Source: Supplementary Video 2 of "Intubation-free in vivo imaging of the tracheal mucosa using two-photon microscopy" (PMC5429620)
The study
The authors built a window and support device that holds the surgically exposed trachea of a living, anaesthetised, spontaneously breathing mouse still for two-photon microscopy without a tube inside the airway. They compare it with their earlier setup, which used an intubation cannula.

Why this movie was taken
It tests the state of the tissue in the intubation-free setup. The mouse is CAG-DsRed, with red fluorescence in cells throughout the body. FITC-dextran (2,000 kDa, green), a label for the blood vessel contents, was injected into the tail vein before filming. Three panels show the same field: left, CAG-DsRed; middle, FITC-dextran; right, merge. The printed clock (h:mm:ss) runs from 0:00:00 to 1:20:30, which over 162 frames is about 30 s per frame. Scale bar 100 µm. The paper does not say whether each frame is a projection of a stack or a single plane.

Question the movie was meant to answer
Where is the injected dextran, inside or outside the blood vessels, over the imaging period, and how much cell movement is there in and around the vessels?

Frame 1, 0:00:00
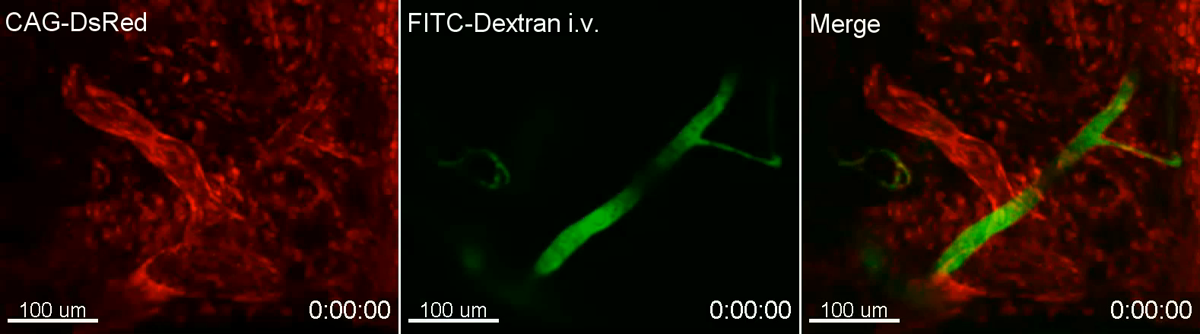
This is the tracheal mucosa of a living mouse, where blood vessels run through connective tissue populated by stromal and immune cells beneath the airway epithelium. Endothelium keeps large plasma molecules in the blood. In other tissues, inflammation or injury opens gaps between endothelial cells, mostly in postcapillary venules, and leukocytes adhere there and crawl out. Dextran of 2,000 kDa should therefore stay inside vessels unless the barrier is seriously breached. The experiment asks whether surgery and the window provoke leakage or unusual cell traffic.

At the start the barrier looks intact. Dextran fills a vessel roughly 25 µm wide, a thin side branch and a small capillary-like loop, with sharp edges and almost no signal in the surrounding tissue. The vessel's dim middle stretch probably dips out of focus or lies under other tissue, since dextran is bright on both sides.

A second, wider tube meets or crosses this vessel. Its wall is outlined by elongated DsRed cells, yet it holds no detectable dextran. It is probably a lymphatic, which drains tissue fluid rather than carrying blood, though an unperfused blood vessel would look similar. Around both lie many rounded or elongated DsRed cells. DsRed is expressed throughout the body, so it cannot identify them, and one frame cannot show which are moving.

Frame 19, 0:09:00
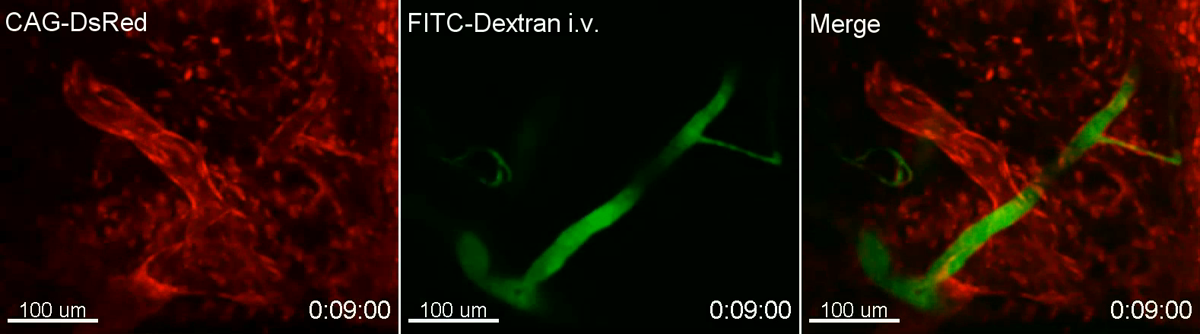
The endothelium still holds the dextran in the blood: the main vessel, side branch and capillary loop keep sharp edges, and the tissue beside them stays dark. The dextran-free tube also remains empty, so no tracer detectably drains into it, as a leak might cause if it is a lymphatic.

At the vessel's lower end, dextran brightens gradually over nine minutes into a curved continuation ending in a rounded profile. This is probably more of the same vessel, bending through the tissue and coming into focus as the mucosa shifts slightly in depth. The rounded part was already faintly visible at the start, and the DsRed wall cells nearby change appearance too. A leak should instead spread as a haze with fading edges. Improved perfusion of this segment is possible but less likely.

Most DsRed cells hold their positions, but a few migrate. One follows the tube's outer edge early on. From about 0:03:30 another leaves the flank of the main vessel near the crossing and travels about 70 µm across the stroma by 0:09:00, roughly 13 µm per minute. That steady pace fits a crawling leukocyte, though DsRed cannot name it, and no cells gather at the vessel wall. Shifting dark flecks within the dextran are probably blood cells displacing labelled plasma.

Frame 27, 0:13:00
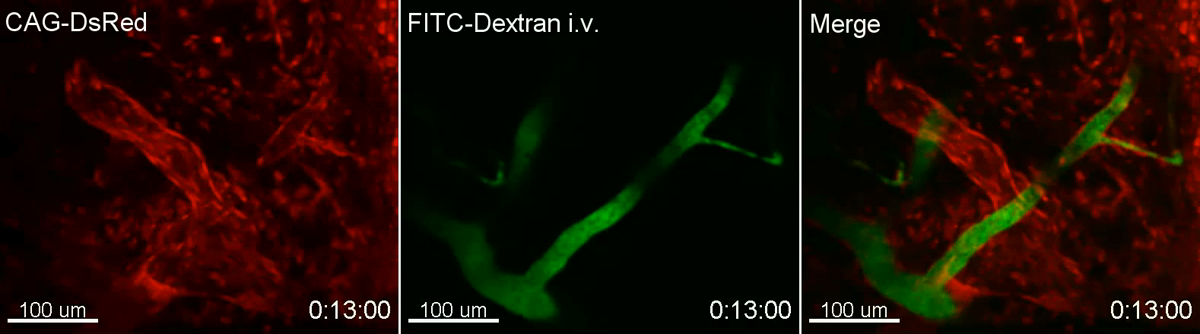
The endothelium still confines the dextran, and the new signal is most likely more vessels entering view as the mucosa keeps shifting in depth. At the main vessel's lower end, the rounded profile and curved continuation have merged into one wide, smooth-sided vessel, supporting the earlier reading of a single bending vessel.

A second dextran-filled segment gradually appears beside the capillary loop and crosses the dextran-free tube at an angle. Dextran does not spread along that tube, so this is probably a separate blood vessel above or below it. Its blurred edges alone could suggest a leak, but it keeps a narrow, elongated shape. Meanwhile, the loop loses its upper arc and new DsRed wall-like outlines appear elsewhere. A depth shift explains all these together, although altered capillary flow could contribute to the loop's fading.

Most DsRed cells along the vessels hold position, while at least two crawl. The cell that left the main vessel reaches its farthest point near 0:11:30–0:12:00 and turns back toward the crossing. A second, elongated cell moves about 35 µm through the stroma above the tube in four minutes. Stationary neighbours show that a sideways tissue shift cannot explain these paths; there is no visible accumulation at the walls.

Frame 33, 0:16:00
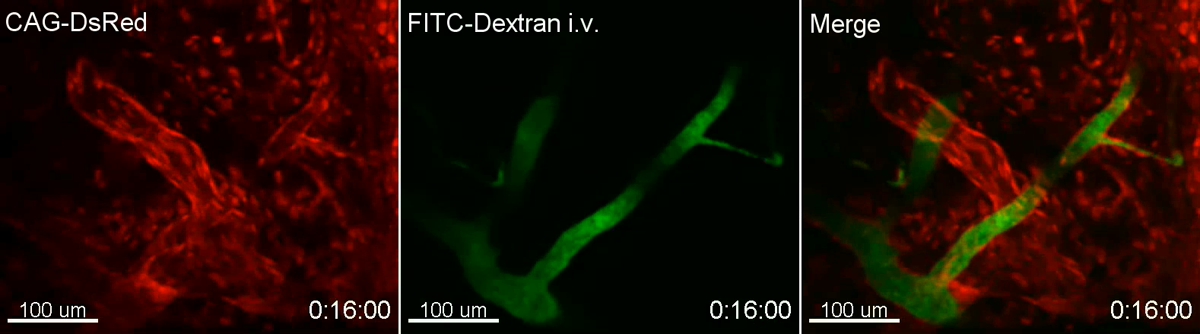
The endothelium is still holding the dextran in, and the second vessel now gives a stronger test of that. Over three minutes its segment beside the capillary loop becomes longer and better defined, with straighter, parallel sides. Leaked dextran should instead have spread and blurred, so this supports the earlier reading of a separate blood vessel coming into focus. The loop shrinks to a small remnant, and more lengthwise DsRed strands become distinct in the wall of the dextran-free tube. A continuing slight depth shift probably explains all three, rather than wall cells rearranging.

That tube remains free of dextran except where the second vessel overlaps it, so there is still no sign of tracer draining along it.

The crawling DsRed cell completes its turn: in these three minutes it travels about 40 µm back toward the place where the tube crosses the main vessel. A path out and back at leukocyte speed suggests patrolling of the tissue rather than passive displacement, since neighbouring cells keep their arrangement. It is one cell, and none build up at the vessel wall.

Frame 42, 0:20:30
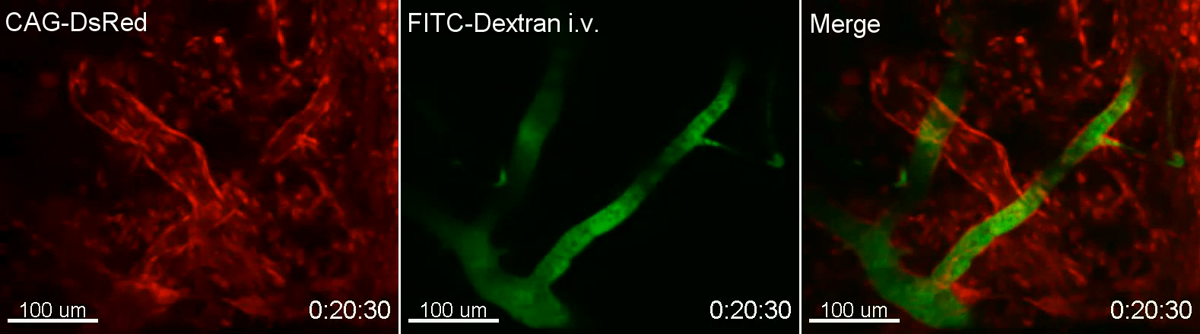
The endothelium still confines the dextran, and the second blood vessel now appears to belong to the same network as the main one. Its dextran column lengthens both ways across the dextran-free tube, and its lower end now meets the wide vessel into which the main vessel runs. This could be a junction of venules, though flow direction is not visible and an overlap in depth remains possible.

The dextran-free tube changes from a surface streaked with DsRed strands to two bright walls around a darker interior. The wall cells probably have not moved; the focal plane has passed from the tube's wall into its lumen. That lumen contains no dextran beyond the sharp borders of the crossing vessel, which strengthens the case for a lymphatic or an unperfused vessel. The same shift probably explains the fading side branch and the filling-in of the main vessel's dim stretch.

The crawling DsRed cell moves about 20 µm more, reaches the crossing by about 0:17:30 and can no longer be separated from the cells there. Most other DsRed cells in the stroma keep their arrangement, with no visible gathering at vessel walls.

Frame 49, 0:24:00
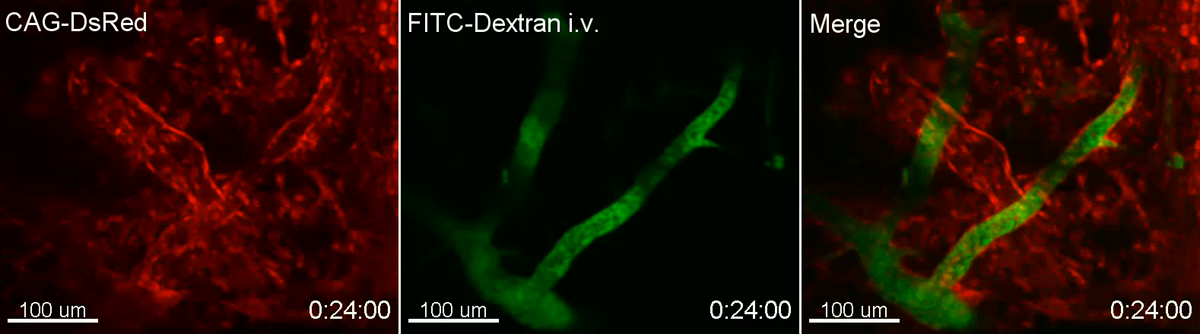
The endothelium still holds the dextran in the blood about 24 minutes into filming. Both dextran-filled vessels and their apparent junction keep smooth borders, and the stroma beside them stays dark. The second vessel can now be followed further up beyond the dextran-free tube, and its course stays narrow, as expected of a vessel rather than a leak.

The dextran-free tube's wall on the side toward the junction thins and breaks into short DsRed spots, while the opposite wall stays a continuous line. The change builds over several frames; its apparent suddenness in the last half minute is partly a refresh in the video coding. A continuing depth shift or tilt explains it better than wall cells detaching, and it also fits the fading side branch. The spots could be wall cells seen face-on; cells inside the tube are possible, but no entry is visible.

From about 0:23:00 a round DsRed cell appears within the dextran column of the main vessel, just above the side branch, and shifts along it at a walking pace. Flowing blood would have carried it away between frames, so it is probably a leukocyte crawling on the endothelium. Recognisable stromal cells largely keep their positions.

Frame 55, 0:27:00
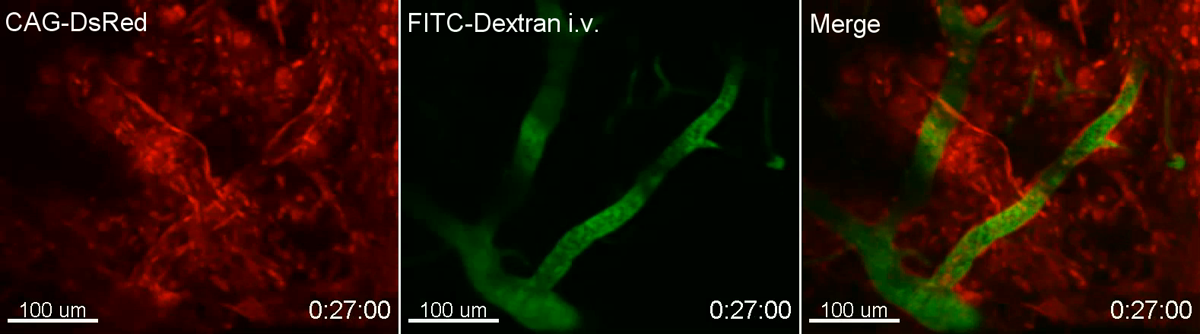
The endothelium still confines the dextran, and even the thinnest vessels now in view appear to hold it. From 0:24:30, fine dextran-filled branches emerge in the stroma between the two larger vessels, first a faint Y-shape and then a second thread. They stay narrow and fixed in place as they brighten, so they are probably capillaries entering focus. A leak would spread outward, though newly restored capillary flow could look similar.

In the dextran-free tube, the spots between the walls give way to a broad, mottled DsRed patch beside the second vessel, while the long wall toward the main vessel stays sharp. The patch builds up in place over about two minutes, with no cells seen streaming in. This favours the earlier face-on wall reading: the plane is probably grazing the tube's curved wall. Cells gathering inside cannot be excluded.

The DsRed cell in the main vessel continues along the lumen to the level of the side branch by 0:25:30, then disappears. From its first sighting it covers about 24 µm in 2.5 minutes, near 9 µm per minute, similar to leukocytes patrolling venules elsewhere (PMC5742122). A rounded DsRed body near the new capillaries brightens without travelling.

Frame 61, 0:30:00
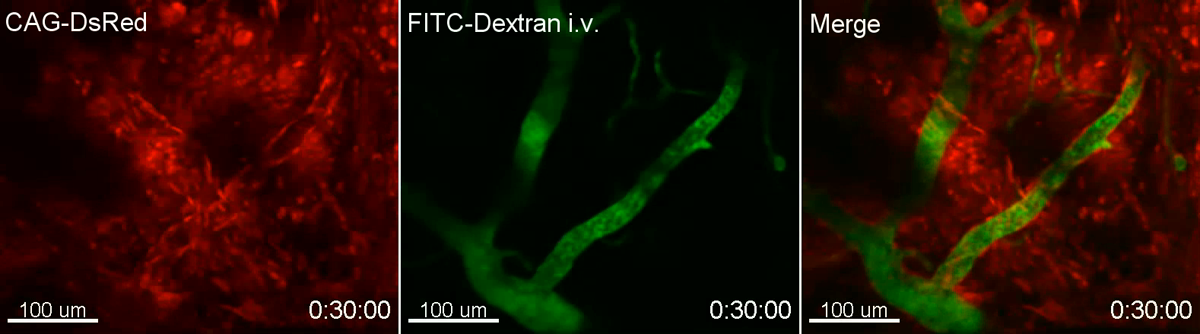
The endothelium still confines the dextran half an hour in, even in the capillaries. The thread in the stroma between the two larger vessels lengthens into a continuous, winding line roughly 10 µm wide or less, and the Y-shaped branch sharpens. Both keep their course and narrow width as they brighten over three minutes, with no halo of dextran beside them. This supports capillaries coming into focus, though a rise in capillary flow could contribute.

The dextran-free tube's long wall stays continuous until the last half minute, then breaks into short DsRed strands. The main vessel's DsRed outline also becomes patchier and its side-branch stub shortens. Such sudden changes at several sites probably reflect another small shift in depth, not wall cells separating; dextran remains sharply bounded where the main vessel's outline thins.

A rounded DsRed body beside the Y-branch blurs in place, while another near the long capillary holds position. No cells visibly gather at the vessel walls or crawl into the dark stroma between the vessels.

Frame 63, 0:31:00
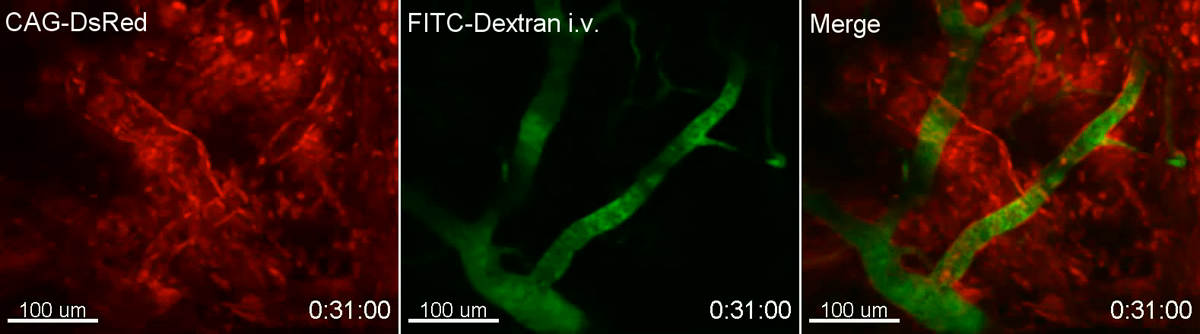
The endothelium still holds the dextran in the blood, and the wall of the dextran-free tube proves never to have broken. Between 0:30:30 and 0:31:00 its short DsRed strands are replaced by one continuous line along the same course. Separated wall cells are unlikely to rejoin that fast, so this supports the earlier reading of a brief depth shift, now reversing. The main vessel's side branch lengthens again from its stub in the same half minute, while the capillaries between the larger vessels dim slightly, as expected if the plane moved back.

A small dextran-bright spot also returns beside the second vessel, where the last remnant of the capillary loop had faded. It is probably that capillary re-entering focus; no haze surrounds it.

A DsRed spot comes back into view over the main vessel's dim stretch. A similar spot occupied this place during the first 16 minutes, before the plane shifted, so it is probably a resident, wall-associated cell rather than a new arrival. Elsewhere, recognisable stromal cells show no clear migration.

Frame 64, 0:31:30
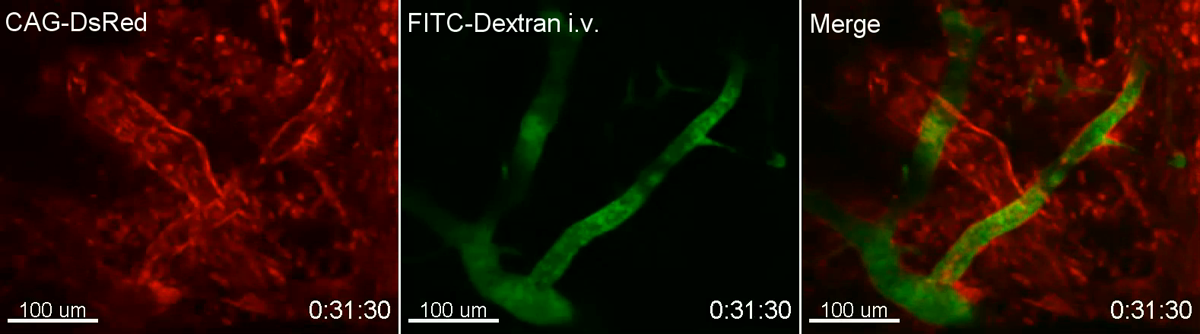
The endothelium still confines the dextran, and the new plane offers a better look at the wall of the dextran-free tube. Its wall on the junction side reappears as a thin DsRed line, so both walls again flank a mottled interior without dextran. This supports the tube reading and makes loss of wall cells unlikely.

Across the upper stroma, a DsRed ring and neighbouring patches give way to scattered spots and a U-shaped border around a dark space. In other tissues, leukocytes crawl at roughly 5–10 µm per minute or somewhat faster, so so many cells could hardly rearrange in 30 seconds. A further depth shift probably explains this, along with the winding capillary's near-disappearance.

The DsRed spot over the main vessel's dim stretch stays put, which argues against a free-flowing blood cell; a wall cell or an arrested leukocyte remains possible. The dextran-bright spot beside the second vessel becomes smaller, and the bright tip of the main vessel's side branch dims, both without spreading, as capillaries leaving focus would.

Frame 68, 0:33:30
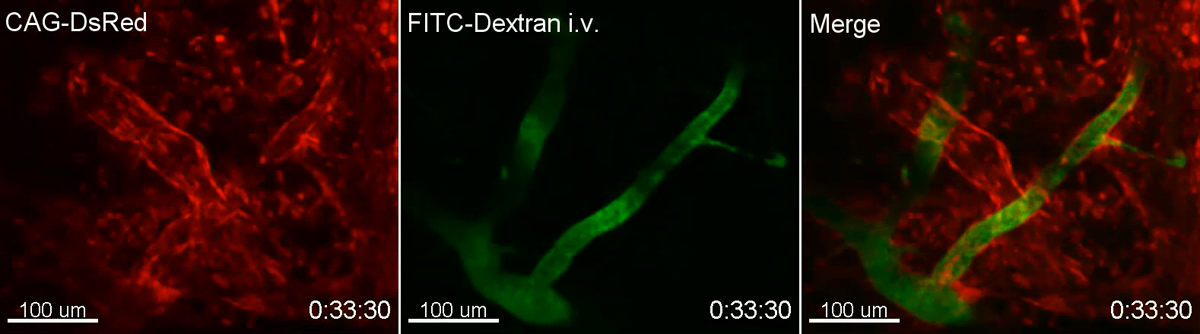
The endothelium still confines the dextran, and the bright tip beyond the main vessel's side branch now proves to belong to it. Over two minutes dextran fills in a thin line from the branch's stub to that tip, with no haze around it. The tip is therefore probably the end of a capillary in view, not a leak, though returning flow could also fill the line. The separate faint spot beside the second vessel neither grows nor spreads.

The dextran-free tube's junction-side wall sharpens into a nearly continuous DsRed line, further evidence against wall-cell loss. The second vessel is brightest just where it crosses between the tube's walls. It possibly lies beneath the tube, whose fluid may scatter less light than the stroma.

The Y-shaped capillary fades from view, but DsRed cells in the upper stroma largely hold position. The spot over the main vessel's dim stretch also stays put, favouring a wall-associated or arrested cell.

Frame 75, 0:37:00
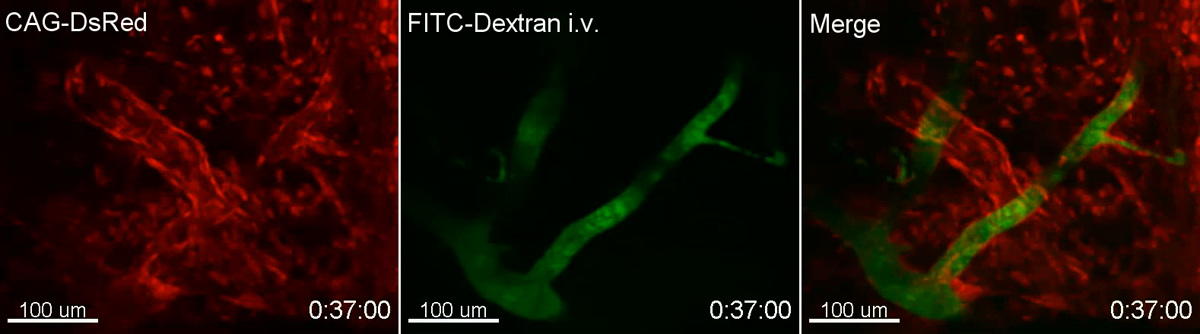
The endothelium still confines nearly all the dextran, and the small spot beside the second vessel now looks like part of a capillary. A short base flickers in and out beneath it, then at 0:37:00 a thin curved arm appears above, making a hook with no haze around it. It lies about where the capillary loop shrank from view around 0:16:00, so it is probably that loop returning. Intermittent capillary flow could add to the flicker.

In the last half minute the second vessel also dims outside the dextran-free tube, while more lengthwise DsRed strands appear between the tube's walls. Early in the movie the loop and these strands were visible before the second vessel appeared. The plane is therefore probably moving back toward its starting depth, grazing the tube's wall again.

Below the main vessel, a broad area of stroma begins to give a diffuse signal in the dextran channel, only just above background. This could be the first trace of dextran outside vessels, but it is too faint to tell from background change.

DsRed cells near the tube change outline, including a forked one that gives way to separate spots, but none can be followed crawling, and none visibly gather along the vessels.

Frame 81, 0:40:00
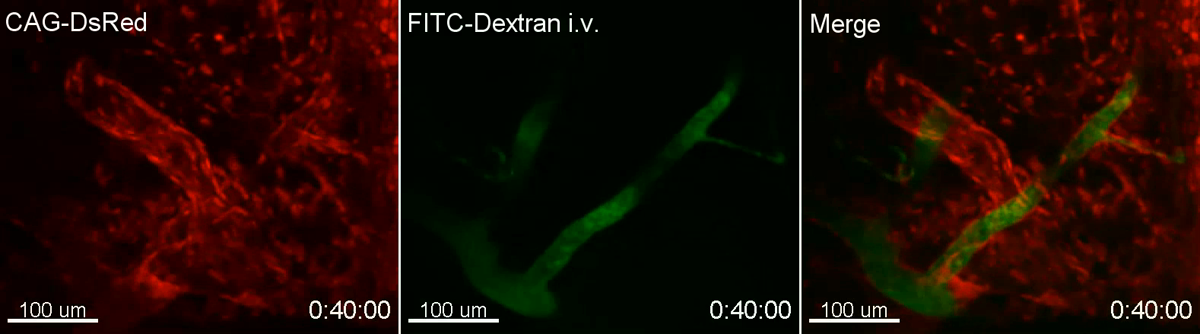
The endothelium still holds most of the dextran, but a faint diffuse signal now spreads through the stroma below the main vessel. It has no vessel shape, and its flat, broad form differs from the capillaries that came into focus earlier. Slow escape of tracer, from this vessel or from one outside the plane, is a reasonable reading; a rise in tissue background remains possible because it is barely above the dark level.

At the same time dextran dims in the second vessel, the hook-shaped capillary and the main vessel's dim stretch. This fading is uneven and DsRed stays bright, so a gradual depth shift probably explains much of it, with slow clearance from the blood contributing.

In the dextran-free tube, DsRed strands and spots increasingly cover the interior, as expected if the plane continues to graze its wall. Some strands also cross the main vessel where the two meet, while dextran remains in that vessel. The tube therefore probably passes over it rather than joining it.

A curved DsRed profile becomes clearer beside this crossing, in place and with no visible approach. Most stromal cells between the tube and main vessel keep nearly the same pattern, and the spot beside the dim stretch stays put.

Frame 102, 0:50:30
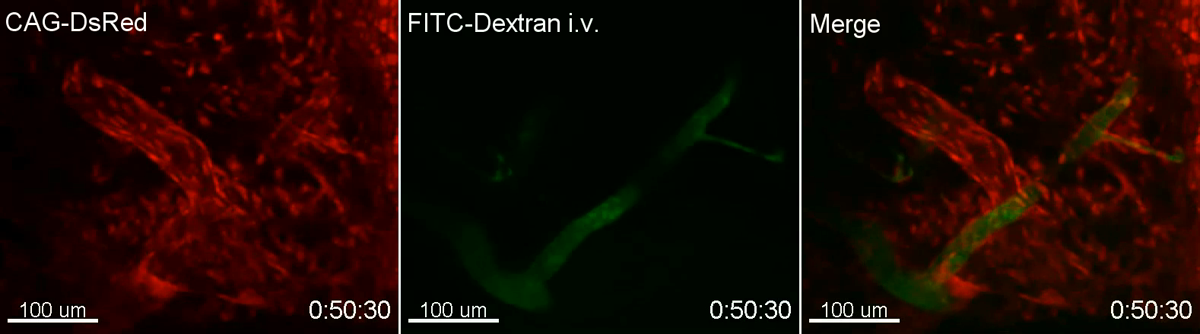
The blood now carries less dextran, and a faint haze outside the vessels keeps growing. Dextran has been falling in the main vessel since about 0:10 and drops by roughly another third in these ten minutes, while the DsRed outlines barely change. Slow clearance from plasma is a better explanation than refocusing; in mouse skin, dextrans of this size also decline in blood while staying inside undamaged vessels (PMC4368817). Bleaching could add to it. Below the main vessel, however, the diffuse signal spreads and strengthens as the vessels dim, which neither clearance nor bleaching would produce. It probably reports slow, limited escape of tracer into that part of the stroma. The stroma above the vessel and the dextran-free tube stay dark.

The steadier view also reveals cell movement. From about 0:39:30 to 0:45:00 one DsRed cell in the upper stroma squeezes past stationary neighbours, changing from compact to elongated, over a path of about 50 µm. Its pace near 10 µm per minute suggests a leukocyte moving through the matrix. Most DsRed cells, including the curved profile at the crossing and the spot by the dim stretch, stay put and are probably resident or wall-associated.

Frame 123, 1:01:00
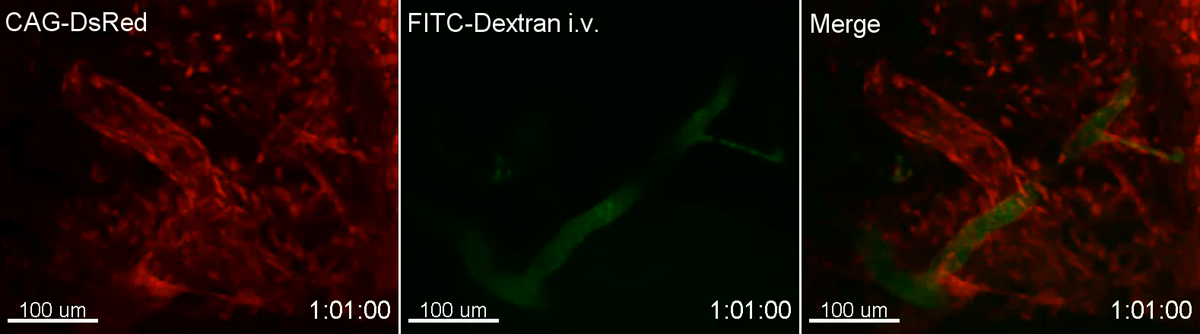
The tissue is much steadier an hour into filming, and both slow tracer loss and cell traffic show more clearly. Dextran dims further in the main vessel and in the wide vessel it joins, while the diffuse signal in the stroma below them about doubles and keeps a broad, shapeless form. This supports limited escape of tracer there, alongside clearance or bleaching of what remains in the blood. The upper stroma stays dark, and the dextran-free tube's lumen gains no tracer.

The thin side branch still holds dextran, in a patchy, beaded line; blood cells displacing plasma probably make the gaps. In the last half minute one sharp gap enters at its base together with a faint DsRed signal, as a leukocyte entering from the main vessel would look.

In the tube, some lengthwise DsRed strands blur into a more even haze between walls that stay in place, so a small depth change is likelier than rearranged wall cells.

Most stromal DsRed cells hold position, but one crawls beside the tube's outer edge from about 0:55:30, covering some 40 µm in 4.5 minutes. It elongates, rounds up and brightens, then fades from view near 1:00:30, probably leaving the plane.

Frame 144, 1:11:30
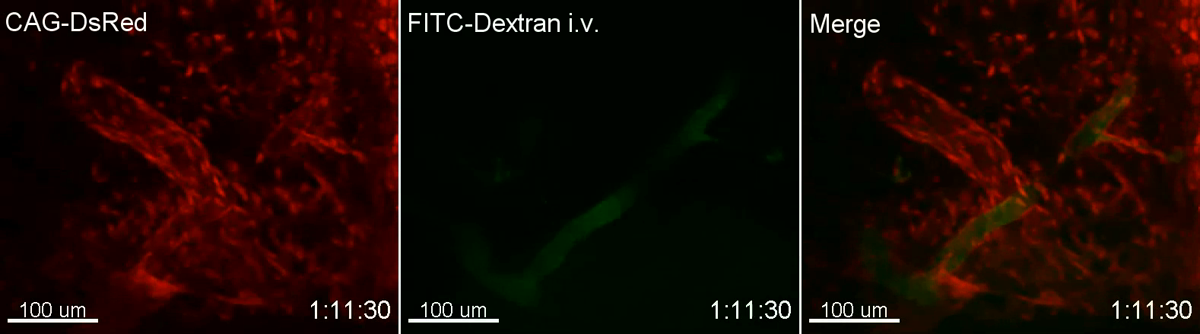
A DsRed cell crawls through the thin side branch, and its passage governs where dextran can be seen there. From 1:01:00 to about 1:06 a sharp dextran gap, filled by faint DsRed signal, moves steadily from the main vessel to the branch's tip at roughly 13 µm per minute, while dextran stays bright on both sides. This matches the pace of leukocytes patrolling microvessels elsewhere (PMC5742122) and is far too slow for free flow. From about 1:09:30 a DsRed body, perhaps the same cell, moves back from the tip toward the main vessel at about twice that speed. Dextran disappears behind it, leaving a short stub and a faint tip at 1:11:30. The cell probably nearly fills the vessel and blocks plasma, so this is a temporary plug rather than loss of the vessel.

The larger vessels dim further, consistent with clearance or bleaching, and the faint diffuse signal persists in the stroma below them. In the dextran-free tube, lengthwise DsRed strands sharpen again within unmoved walls.

Most stromal DsRed cells, including a bright pair above the tube, keep their places. One body near the tube's wall extends and retracts processes in place, and another crosses about 30 µm of the upper stroma in four minutes.

